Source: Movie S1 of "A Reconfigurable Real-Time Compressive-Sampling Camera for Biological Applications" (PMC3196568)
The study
The authors build a camera around a custom 64×64-pixel CMOS sensor that can read chosen regions of the image at high speed while scanning the whole field slowly. They try it on the heart and blood cells of a live Daphnia (water flea), a mostly transparent animal.

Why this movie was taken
It gives an overall view of the animal whose heart was imaged with the new camera. It was not taken with that camera but with a commercial SLR (Nikon D90) at 24 frames per second. One live Daphnia sits in a small chamber on a Nikon Eclipse Ti microscope, lit by white light from above. It is a single colour panel; no stain, fluorescent marker or drug treatment is mentioned, so colours are simply those of the animal and the light. The species, strain and age are not given. The frames shown carry no clock, scale bar or labels, and the heart is not marked in them.

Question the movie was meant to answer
What does the whole live animal look like in the chamber, and which parts of it, including the heart, can be seen to move at ordinary video speed, and how?

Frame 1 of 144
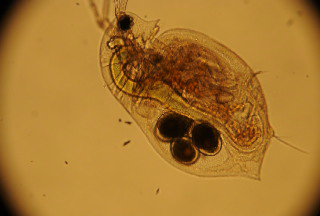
This is an adult female Daphnia seen from the side, and her transparent carapace leaves most organs readable in place. The head carries the single dark compound eye and a pointed rostrum, with the swimming antennae extending out beyond it. The midgut curves back from the head as a yellow-green tube, probably coloured by algal food, and runs to the postabdomen folded at the rear. Ventral to it, the dense brown mass is mostly the overlapping thoracic limbs, which in Daphnia beat to drive water through the carapace for feeding and gas exchange. Dorsally, three opaque, probably yolk-rich eggs or early embryos sit in the brood chamber; I see no embryonic eyes, and no thickened ephippium around them.

The heart should lie between gut and dorsal carapace just in front of the brood chamber, where a faint, pale rounded outline fits. It is a myogenic sac that draws haemolymph in through paired ostia and pumps it forward into an open circulation, typically several beats per second. The movie asks which of these pumps shows at 24 frames per second. For now the animal appears intact, fed and reproductive; one still cannot show whether heart, limbs or gut are moving.

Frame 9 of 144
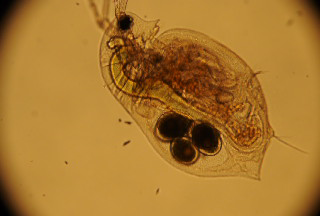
The heart is beating, and fast. In the pale pocket between gut and dorsal carapace, its wall lies further in on one frame and further out on the next, over and over through this third of a second, and the inner position is roughly a quarter narrower across the sac. The carapace beside it holds still, so this is the sac emptying and refilling, caught about twice per beat. The inner wall must be the contracted state, and the current frame shows it.

The thoracic limbs are fairly quiet at first, then begin a stroke in the last two frames: the folds in the rear of the limb mass and the parts beside the postabdomen move together. In Daphnia such strokes draw water and food through the carapace.

The gut is moving too, faintly. Small ripples pass along its hind part, and its dorsal wall beside the heart starts to draw inward. The antennal bases and brood keep their places, so the animal is not swimming.

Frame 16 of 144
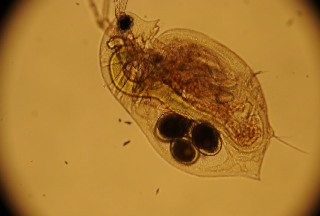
The thoracic limbs complete a stroke early in these 0.3 seconds. The folds around the clear oval lobe at the rear of the limb mass, possibly an epipodite (the limb's gill-like sac), and the tips near the ventral carapace edge shift together, are furthest displaced one frame into the interval, and are nearly back two frames later. The lobe itself barely travels, so the stroke is short and small as seen from the side, and it is easily missed in a few still views.

The heart goes on alternating between a narrower and a wider outline on successive frames. The difference shrinks toward the end, as it would if the beat slips slowly against the camera so that the two views per beat fall nearer mid-stroke.

The midgut's dorsal wall beside the heart draws inward, furthest about 0.1 second before the end, then starts to relax: a muscular constriction of the gut. The antennal bases and brood stay put.

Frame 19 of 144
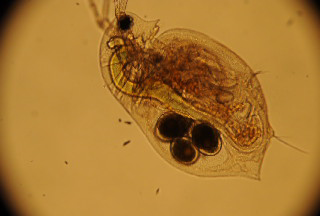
The thoracic limbs make a second stroke, about 0.4 seconds after the first. The folds around the oval lobe and the parts beside the postabdomen start to shift one frame ago and are at their furthest now. That spacing corresponds to two to three strokes per second, somewhat slower than the 226 per minute counted in untreated D. magna (PMC6570677), though two strokes do not establish a rhythm.

The heart's wall now differs little between successive frames. Because this follows a steady, gradual loss of the contrast between narrow and wide views, it is better explained by the camera catching the same middle position on each half-beat than by a weakening heart.

The gut carries a constriction forward: a narrow disturbance of its wall, beside the second egg, moves toward the head during this eighth of a second. Waves running this way are antiperistaltic. The antennal bases and brood show no displacement.

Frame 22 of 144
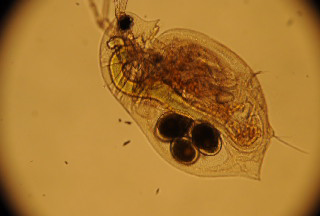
The thoracic limbs finish their second stroke and come to rest: the displaced folds around the oval lobe are most of the way back one frame in and settled by the current frame. Each stroke so far has taken only about 0.15 seconds from start to return, so three or four frames contain all of it.

The heart's wall is at its least changeable here. The narrow and wide outlines that alternated earlier are replaced by nearly the same, softer contour on each of these frames, with only a slight difference returning by the end. A sac sampled almost exactly twice per beat would look like this when both views fall halfway between filled and contracted, so the beat rate is probably close to twelve per second; the apparent fading does not show the heart pausing.

The gut constriction beside the second egg reaches the end of its visible run toward the head. The dorsal gut wall beside the heart has relaxed outward.

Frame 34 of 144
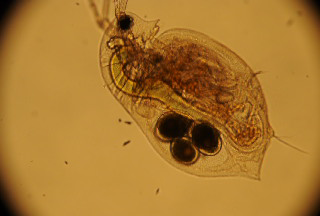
The heart's alternation returns over this half second. The difference between successive views is slight at the start and grows frame by frame, until by the end the wall is clearly narrow on one frame and wide on the next; the current frame shows the contracted state. This smooth regrowth, after an equally smooth fading, fits a steady beat of close to twelve per second drifting against the camera's 24 frames per second. That is fast, since untreated D. magna average about 420 per minute (PMC6570677).

The thoracic limbs pause. The folds and the oval lobe hold their places, with no stroke for the 0.6 seconds since the last one. The heart beats on through the pause, as a myogenic pump can.

The hind gut still sends small ripples toward the head, about one every half second, and the midgut wall beside the heart begins to draw inward again. The postabdomen's hind edge makes a very small pulse near the end.

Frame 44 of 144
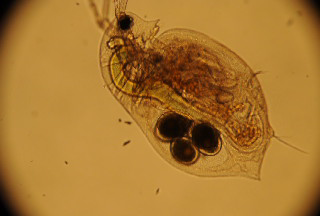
The thoracic limbs resume stroking after a pause of about 0.8 seconds. They make one full stroke in the middle of these 0.4 seconds, with the folds around the oval lobe, the limb tips and the parts beside the postabdomen all shifting together and returning, and start another in the current frame. The two are about 0.3 seconds apart, so the rhythm is near three per second once it restarts. The carapace margin and eggs stay fixed, so the movement belongs to the limbs. What ends the pause cannot be seen.

The heart alternates strongly between narrow and wide at first, then the two views grow alike again. This repeats the earlier fading and fits a steady beat rather than a change in strength.

The midgut's dorsal wall beside the heart draws inward to its furthest point in mid-interval and relaxes. This is the second constriction there, about a second after the first.

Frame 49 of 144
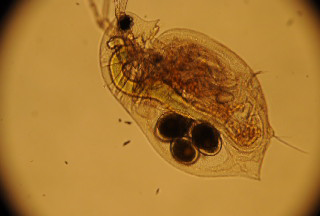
The thoracic limbs finish a stroke and rest briefly. The folds beside the oval lobe are furthest displaced one frame in and back near their places two frames later. Because another stroke came 0.3 seconds before it, this belongs to a restarted run of strokes rather than an isolated twitch.

The heart's narrow and wide views become almost identical in mid-interval, for the second time. The two moments of least change are about 26 frames apart, which puts the beat roughly half a cycle per second away from twelve: about 11.5 or 12.5 beats per second. At 24 frames per second these two rates give the same pictures, so I cannot choose between them, and both assume that the movie runs in real time.

In the gut, a new constriction runs toward the head beside the second egg, following the path of the earlier one, while the wall beside the heart relaxes outward.

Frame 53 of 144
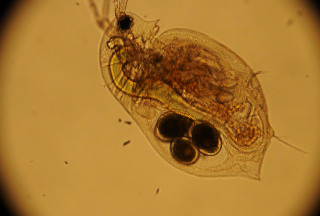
The thoracic limbs make another stroke, the third of this run. The folds around the oval lobe start to shift one frame ago and are at their furthest now, together with the limb tips and the parts beside the postabdomen. It comes about a third of a second after the last, so the strokes are regular at close to three per second. The eggs and carapace margin stay put.

The heart's narrow and wide outlines separate again on successive frames after their recent near-match, and the current frame catches the wall in its contracted position. The beat is therefore continuing as before.

The gut constriction beside the second egg keeps travelling toward the head. The hind edge of the postabdomen makes another very small pulse during the interval. It falls between limb strokes, so it is probably a movement of the hind body or rectum rather than a passive tug from the limbs.

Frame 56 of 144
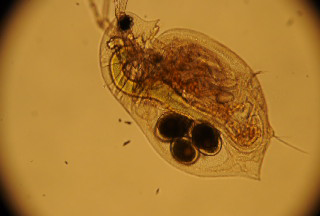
The thoracic limbs complete the return half of their stroke and rest. The folds around the oval lobe and the parts beside the postabdomen are partly back one frame in and close to their resting places two frames in. Quick displacement, quick return and then a rest of several frames is the pattern every stroke has shown, so the limbs spend more time at rest than moving even while they beat.

The heart now shows its two states plainly on consecutive frames: narrow at the start, then wide, narrow, and wide in the current frame. The front egg next to it does not change size or place with this alternation, so the sac itself is contracting and refilling. Its diameter changes by roughly a quarter, a substantial stroke for so small a pump.

The midgut wall beside the heart is relaxed, between constrictions.

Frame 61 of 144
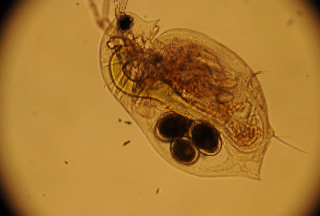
The thoracic limbs rest through most of these 0.2 seconds and begin their next stroke in the current frame. The parts beside the postabdomen are already displaced and the oval lobe's surroundings are starting to follow, about a third of a second after the previous stroke began. The run of strokes therefore continues at the same pace. Before it, the limb tips near the ventral carapace edge rearrange slightly, a smaller movement than a stroke.

The heart alternates at its fullest, wide and narrow on every other frame, and the current frame catches it narrow. The sampling now falls near the two extremes of each beat, so these frames give the clearest view of filled against contracted.

Small ripples continue toward the head along the hind gut, while the midgut wall beside the heart is near its relaxed position. The antennal bases and eggs stay in place.

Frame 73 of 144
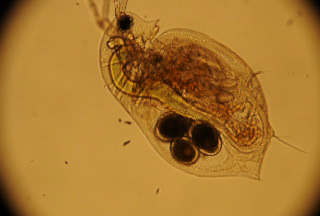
The thoracic limbs make two strokes in this half second. One peaks just after the start and the next about 0.4 seconds later, each displacing the folds around the oval lobe and the parts beside the postabdomen and each reversing within a few frames. With the strokes before them, they form a run of five since the last pause, at close to three per second, so the animal is probably driving water through its carapace, although no particles show the current.

The heart's two states grow alike over the interval and are almost the same near its end, so the wall looks faint in the current frame. This is the third such match, again about one second after the last, and fits a regular beat.

The midgut wall beside the heart draws inward for the third time and begins to relax, while another constriction appears beside the second egg and moves toward the head. The postabdomen's edge pulses slightly near the end.

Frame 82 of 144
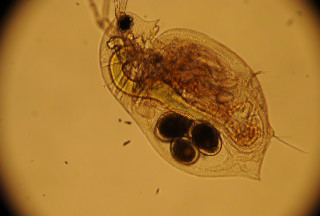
The heart's alternation grows back over these roughly 0.4 seconds. The wall is almost the same from frame to frame at the start, then clearly wide and narrow in turn, and the compact oval in the current frame is the contracted state, with the wide, filled outline one frame before it. The front egg does not alternate with it, so the sac itself is changing size.

The thoracic limbs take a longer rest after their run of five strokes. The folds shift slowly and slightly about two-thirds of the way through, but the parts beside the postabdomen, which have moved with every stroke, stay still. I therefore do not count this as a stroke. Circulation continues through the rest.

In the gut, the constriction beside the second egg finishes its forward run and the wall beside the heart relaxes fully outward. Ripples on the hind gut continue toward the head.

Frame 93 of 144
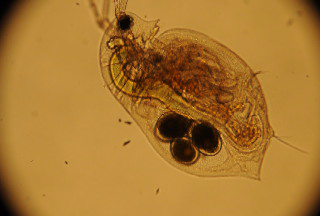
The thoracic limbs resume with a strong stroke at the start of these 0.46 seconds and begin another in the last two frames. The folds around the oval lobe, the limb tips and the parts beside the postabdomen move together, as before. The rest before it lasted a little over half a second, and the two new strokes are about 0.4 seconds apart, slightly slower than the last run.

The heart alternates fully between wide and narrow at first, then its two views converge and are nearly identical now. The nested curves inside the softer outline appear just when the wall is caught midway, so blurred or overlapping parts of one moving wall explain them at least as well as a separate pericardial boundary.

The midgut wall beside the heart starts to draw inward again, and a new constriction appears beside the second egg at the end. The postabdomen's edge makes a slight pulse shortly before.

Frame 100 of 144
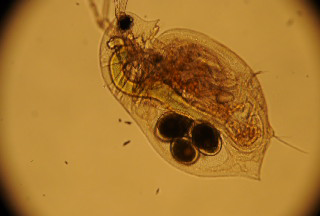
The thoracic limbs complete a stroke and rest. The folds around the oval lobe reach their furthest displacement one frame into these 0.3 seconds and are largely back two frames later, and the lobe then keeps its closed outline to the end.

The heart's narrow and wide views, nearly alike at the start, separate steadily, and the current frame catches the wide, filled state. The clear and faint views on neighbouring frames are thus the two halves of one beat, so they reveal the phase of the beat even though the exact rate remains either about 11.5 or 12.5 per second.

The gut is active. The wall beside the heart draws inward to its furthest point early on and relaxes, the fourth such constriction at intervals of a little over a second, while a wave further back, beside the second egg, travels toward the head. Each of these hind waves probably becomes the next constriction near the heart about 0.9 seconds later, as the earlier pairs have done.

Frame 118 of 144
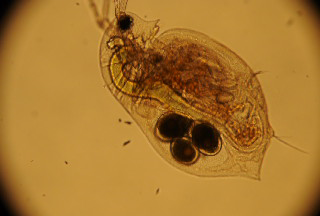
The gut gives the main event of this three-quarters of a second. After the limbs make one stroke early in the interval, and a constriction starts forward beside the second egg, almost the whole gut shifts suddenly within about two frames, roughly 0.2 seconds before the end. The front midgut, the part beside the brood and the hind part move together, and the postabdomen's outline shifts with them. The regular forward ripples are lost from then on. A strong contraction along the whole gut would do this, perhaps one that ends a bout of antiperistalsis; nothing is seen leaving the anus.

The thoracic limbs make no further stroke after the first, so the gut shift falls within a limb pause of more than half a second. Whether the two are linked cannot be seen.

The heart keeps alternating between narrow and wide, strongly at first, then with the usual convergence shortly before the end, and it is fairly narrow now. It shows no pause at the gut shift.

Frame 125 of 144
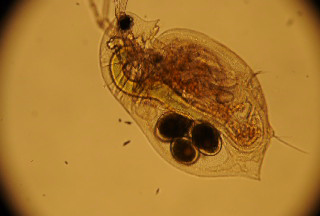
The thoracic limbs end a pause of nearly 0.9 seconds with a new stroke in the last two frames. The folds around the oval lobe and the parts beside the postabdomen jump together and are at their furthest about now, as in earlier strokes. It is one of the two longest rests so far, and the stroke itself is no weaker for it.

The front midgut does not return to its earlier rhythm. Its looped part in the head starts to slide bodily ventrally, carrying its cross-lines along, and the hind gut shows no clear forward ripples. The gut may be relaxing into a new resting position after its recent sudden shift, but the movement alone does not tell which muscles act.

The heart's alternation grows on successive frames and is strong by the end, with the wide, filled state now. The beat goes on unaltered while limbs and gut change their activity.

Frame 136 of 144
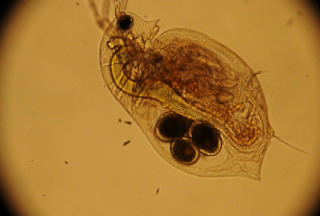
The thoracic limbs finish one stroke at the start of these 0.46 seconds and make another about a third of a second later. The folds around the oval lobe, the limb tips and the parts beside the postabdomen shift and return together both times. This spacing repeats the pace of the earlier runs, close to three per second, so the long pause has not slowed the rhythm itself.

The front midgut finishes its slide in the first few frames and then stays still. Its wall keeps the new position, the wall beside the heart no longer draws inward, and no clear wave passes toward the head. The gut has therefore gone from rhythmic waves to near rest, while the limbs have gone back to stroking.

The heart alternates strongly at first. Its two views then converge and are almost alike just before the end, so its wall looks faint now. This is the expected match between beat and camera and shows no slowing or stopping.

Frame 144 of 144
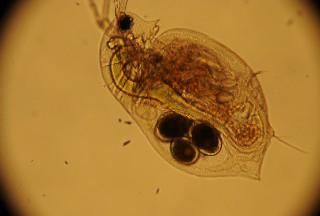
The heart beats on to the end of the movie. Its narrow and wide views separate again on successive frames, and the last frame shows the wide, filled state.

The thoracic limbs make no further stroke in this final third of a second, and the gut stays close to rest; only the hind edge of the postabdomen makes one more very small pulse.

Over about six seconds, then, three pumps work on different clocks. The heart alternates steadily at about 11.5 or 12.5 beats per second. The limbs make twelve short strokes, in runs of two to three per second separated by rests of up to 0.9 seconds. The gut sends waves toward the head, with a constriction beside the heart about every 1.1 seconds, until a sudden shift of the whole tube stops them. The heart is unaffected by either change, as a myogenic pump allows. Ordinary video shows all three, but it samples the heart only about twice per beat, so its waveform needs faster imaging.

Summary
This adult female Daphnia moves her haemolymph with a fast myogenic heart, draws water through the carapace with short strokes of her thoracic limbs, works her gut by waves, and broods three opaque eggs or early embryos. Over six seconds she stayed in place, with carapace and antennal bases fixed. The heart, between gut and dorsal carapace just ahead of the eggs, alternated between a wide and a narrow outline on successive frames throughout, narrowing by roughly a quarter. The two views became alike about once a second (near 0.8, 1.9, 2.9, 3.8, 4.7 and 5.5 s), because the beat slips against the camera, and not because it weakens. This gives about 11.5 or 12.5 beats per second. The limbs made twelve strokes, at 0.4 and 0.75 s, five from 1.5 to 2.9 s, three from 3.5 to 4.3 s, and two at 5.2 and 5.5 s. Gut waves ran toward the head until about 4.6 s, when nearly the whole gut shifted within about 0.1 s. The waves then ceased, and the front midgut slid to a new resting position by about 5.3 s. The heart continued through these changes.

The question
The movie answers this well. It shows the whole animal and three moving systems. The heart is unmarked, but the fast alternation fills exactly the sac where anatomy places it, best in frames 32–36 and 78–86. Filled and contracted states can be told apart; the course of a beat cannot, since there are only about two views per beat and 11.5 and 12.5 per second look alike. Each limb stroke lasts about 0.15 s and shifts the limb folds together (for example frames 44–47 and 52–55). The midgut wall beside the heart constricts about every 1.1 s (near frames 14, 40, 69 and 95), following waves that start further back, and smaller ripples cross the hind gut about twice a second. The rates assume that the 24 frames per second are real time. Swimming is not seen.

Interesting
First, the heart is fast. Untreated D. magna averaged about 420 beats per minute and 226 limb strokes per minute (PMC6570677), whereas here the heart is near 700 and the limbs make 120, with pauses. Lamp heat, small species or confinement could matter. I am fairly sure of the rhythm, less of its cause. High-speed filming with temperature recorded would settle the rate.

Second, the gut waves run forward. In other crustaceans, such antiperistalsis has been linked to taking in water through the anus; here no water movement is visible. I am confident of the direction, but the function is a guess. Dye or particles near the anus would test it, and would show whether the sudden shift at 4.6 s precedes defecation.

Third, the compound eye makes tiny jerks several times a second until about 3.6 s, larger than any movement of the antennal bases, and fewer later. Eye muscles are the likely source, with moderate confidence because the movements are very small. Magnified filming with light flashes would test this.

